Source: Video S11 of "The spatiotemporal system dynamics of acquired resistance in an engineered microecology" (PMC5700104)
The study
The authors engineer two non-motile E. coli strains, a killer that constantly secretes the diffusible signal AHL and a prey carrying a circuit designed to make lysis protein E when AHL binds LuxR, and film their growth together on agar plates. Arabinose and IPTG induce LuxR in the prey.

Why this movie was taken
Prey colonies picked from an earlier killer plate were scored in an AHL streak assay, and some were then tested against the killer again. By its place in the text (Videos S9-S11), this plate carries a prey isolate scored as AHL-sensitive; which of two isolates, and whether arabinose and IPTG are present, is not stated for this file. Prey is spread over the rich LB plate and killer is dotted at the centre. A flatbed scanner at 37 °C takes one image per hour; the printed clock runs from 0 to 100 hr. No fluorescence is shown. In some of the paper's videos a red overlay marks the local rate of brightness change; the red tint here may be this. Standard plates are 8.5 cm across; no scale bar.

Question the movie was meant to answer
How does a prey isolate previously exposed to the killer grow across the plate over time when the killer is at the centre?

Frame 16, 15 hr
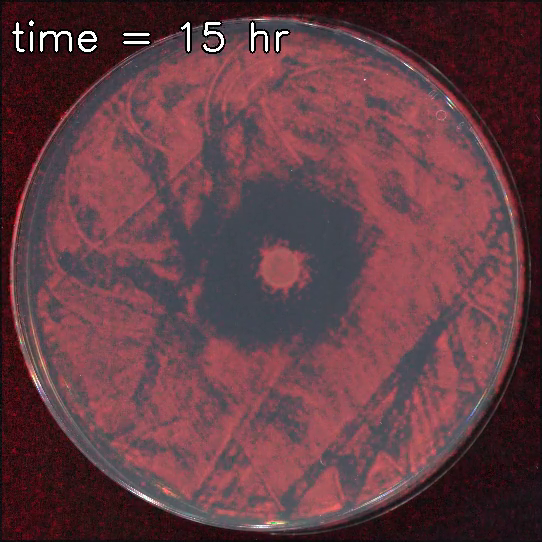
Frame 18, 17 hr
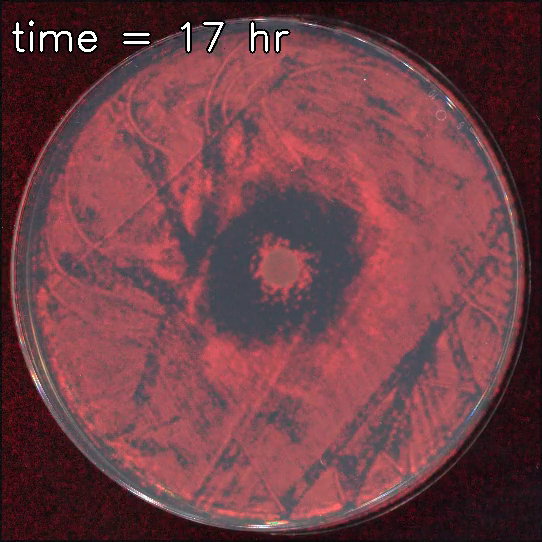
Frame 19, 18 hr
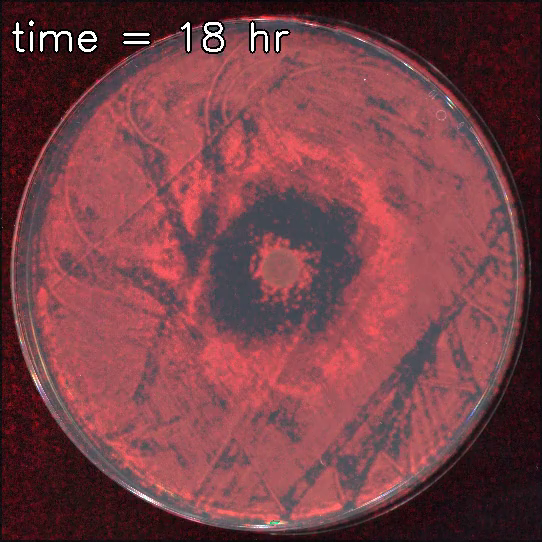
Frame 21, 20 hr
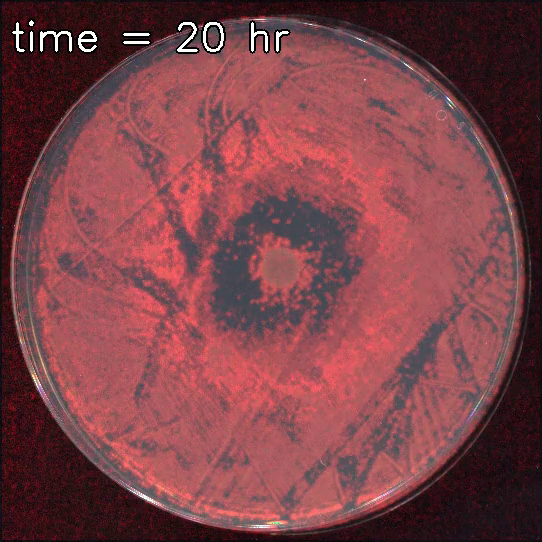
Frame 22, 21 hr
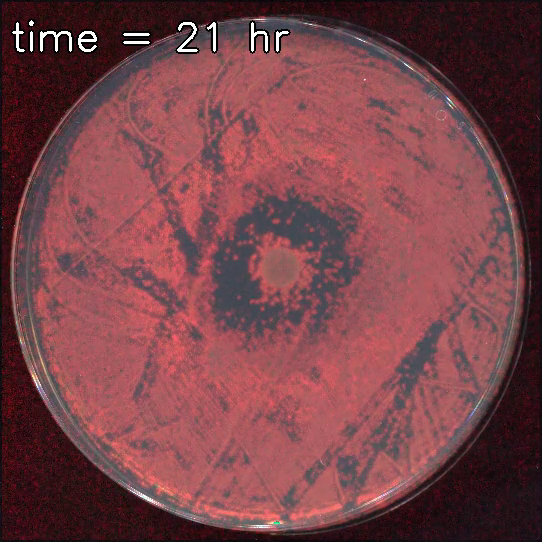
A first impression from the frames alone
Gap colonies appear from both sides and mid-gap fills last. In the frames, spots emerge beside the drop first (about 14-17 hr), then farther out (about 18 hr), and mid-gap last (about 19-20 hr). Prey at the outer margin fills inward over the same period. AHL falling away from the killer should delay prey most beside the drop, so a single population of AHL-delayed prey does not explain the inner trend. Two sources (killers displaced from the drop, plus escaping or delayed prey) would explain it. So would prey helped by unused nutrients, or a non-monotonic dose response. Strain identity is not shown.

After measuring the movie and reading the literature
Colonies return first beside killer, last mid-gap
On one plate, bacteria in the cleared ring around a toxin-signalling killer drop reappeared first near the drop, then further out, while the outer lawn closed inward, so the middle of the ring filled last; poisoning that simply fades with distance does not predict this.

What these colonies are, and why they are ordered so, cannot be tested from the movie: it needs strain markers, retesting of picked colonies, and a second plate. What follows separates what is seen from what is inferred.

Prey S2, an isolate that survived an earlier killer plate, was spread on a plate with both inducers and challenged with killer at the centre (Table S1). A clear ring forms around the drop, then partly refills. The first reader saw it refill from both sides, and the pixels confirm that.

I located each late colony and asked when its spot first brightened. Just outside the drop the median is 15 hr, rising to 19 hr at 44-60 px (about 11-14 mm from the centre), then falling to 13 hr in the outer lawn; 0 of 60 colonies at 44-60 px appeared before 17 hr. The order holds in 11 of 11 channel and threshold settings. Mid-gap lags each side by about 3 hr, unadjusted for crowding. Colony-free spots stay dark, and colony density is similar across the gap. Some checks weaken this: matching on local brightness shrinks the trend, and isolated colonies all appear near 19 hr from 40 to 85 px. Local brightness is partly a result of early growth, so this over-corrects, but crowding may contribute, mainly on the outer side.

AHL should be strongest at the drop. If it alone delayed prey, colonies beside the drop would be last; they are not. That part of the reader's reasoning stands; its two sources are not shown.

Killers shed from the drop remain possible: the margin is lobed here, smooth in S1, S8 and S9, and the gap colonies are lopsided. But shed killers should appear together and thin out with distance. Resistant prey should be early mid-gap too. I favour, at about 45%, prey inhibited by AHL over a long range and helped by something near the killer. The support is mixed: lawn near the drop becomes brighter in S10 and weakly in S8, but is thinner in S9, and S1 has no near-drop ring. An AHL dot leaves the centre empty, but with wild-type prey.

One possible help is ampicillin removal: prey that lost their lysis plasmid would survive AHL but need the killer's beta-lactamase, as satellite colonies do. This is untested, and S1 speaks against it.

The paper gives S9-S11 one shared sentence, and no figure viewed shows S11. Its nearest remark, for other plates, is that growth may scale with proximity to the killer. The order is real on this one plate, repeats in 0 of 5 others, and is best read as a new case of opposing gradients.

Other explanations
(1) Killer cells displaced from the drop (about 27%). For: lobed margin and an arc of growth concentric with the left edge of the drop, while the drop margins in S1, S8 and S9 look smooth, so a one-plate accident is plausible; the 56 colonies at 28-50 px are lopsided (1-9 per sector); few cells are needed. Against: AHL-immune single cells should appear together at any distance and thin out with radius, and neither is seen, although spots seeded by several cells near the drop could mimic the gradient. Sectors with more gap colonies have a narrower margin (rho -0.74, 12 sectors), which extra AHL sources would not predict, but shared seeding differences could also cause it. Colour does not decide: blue/green 0.59-0.62 near the drop, 0.58-0.61 in the outer lawn, 0.47 in the drop; thickness confounds it.
(2) AHL-resistant prey, or release from competition (about 15%). For: IS10 insertions documented; large colonies at the inner edge with AHL alone. Against: the same mutants should be equally early mid-gap, but 0 of 60 colonies at 44-60 px appeared before 17 hr.
(3) Non-monotonic response of prey to AHL or LuxR (about 8%). For: one population suffices. Against: AHL alone leaves the centre empty, in wild-type prey; Prey S2 was not tested.
(4) Crowding or detection producing the apparent order (about 5%). For: isolated colonies flat at 40-85 px and the brightness-matched comparisons. Against: flat colony density with radius, spacing-controlled correlations of 0.81-0.84, and the U in 11 of 11 settings.
(5) One prey population delayed by AHL with a monotonic dose response and no other influence: the inner trend speaks against it.

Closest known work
PMC5700104 (source, opened): same system; reports a kill zone and, on uninduced wild-type plates, large colonies near the killer from about 40 hr. Left as new: the two-sided order of appearance, mid-gap last, at 13-22 hr on an induced plate of Prey S2.
PMC4817691 (opened at passages), the nearest outside paper: E. coli satellite colonies grow around beta-lactamase producers on ampicillin agar only near the producer, usually after 24-72 hr and from dense inocula. Same: distance-limited growth around a producer. Differs: no opposing killing signal, so no late middle; later than here.
PMC11197083 (opened at keywords): diffusion of AHL signals in agar; my keywords returned nothing on non-monotonic growth.
Seen only as abstracts: PMC8389023 (multiple inhibition zones around a rhubarb antibiotic), PMC6884583 and PMC8443724 (social protection by beta-lactamase), PMC11411163 (escape from lysis circuits). None describes this pattern in its abstract. The search was limited to titles and abstracts.

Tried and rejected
Overlay-only artefact: rejected, the U holds in green and blue. Seeding: colony density is flat with radius and spacing does not remove the trend, but matching on local brightness weakens it and isolated colonies are flat at 40-85 px, so crowding is not fully excluded. Drop expansion: half-brightness radius grows from 19 to 30 px by 31 hr, including merged colonies, so radii below 30 px were not relied on. Colour as a strain marker: inconclusive. Onset against radius in S1 and S2: too few inner colonies (S1 two, S2 none inside 65 px) to test the inner trend; overall rho +0.32 and +0.07.

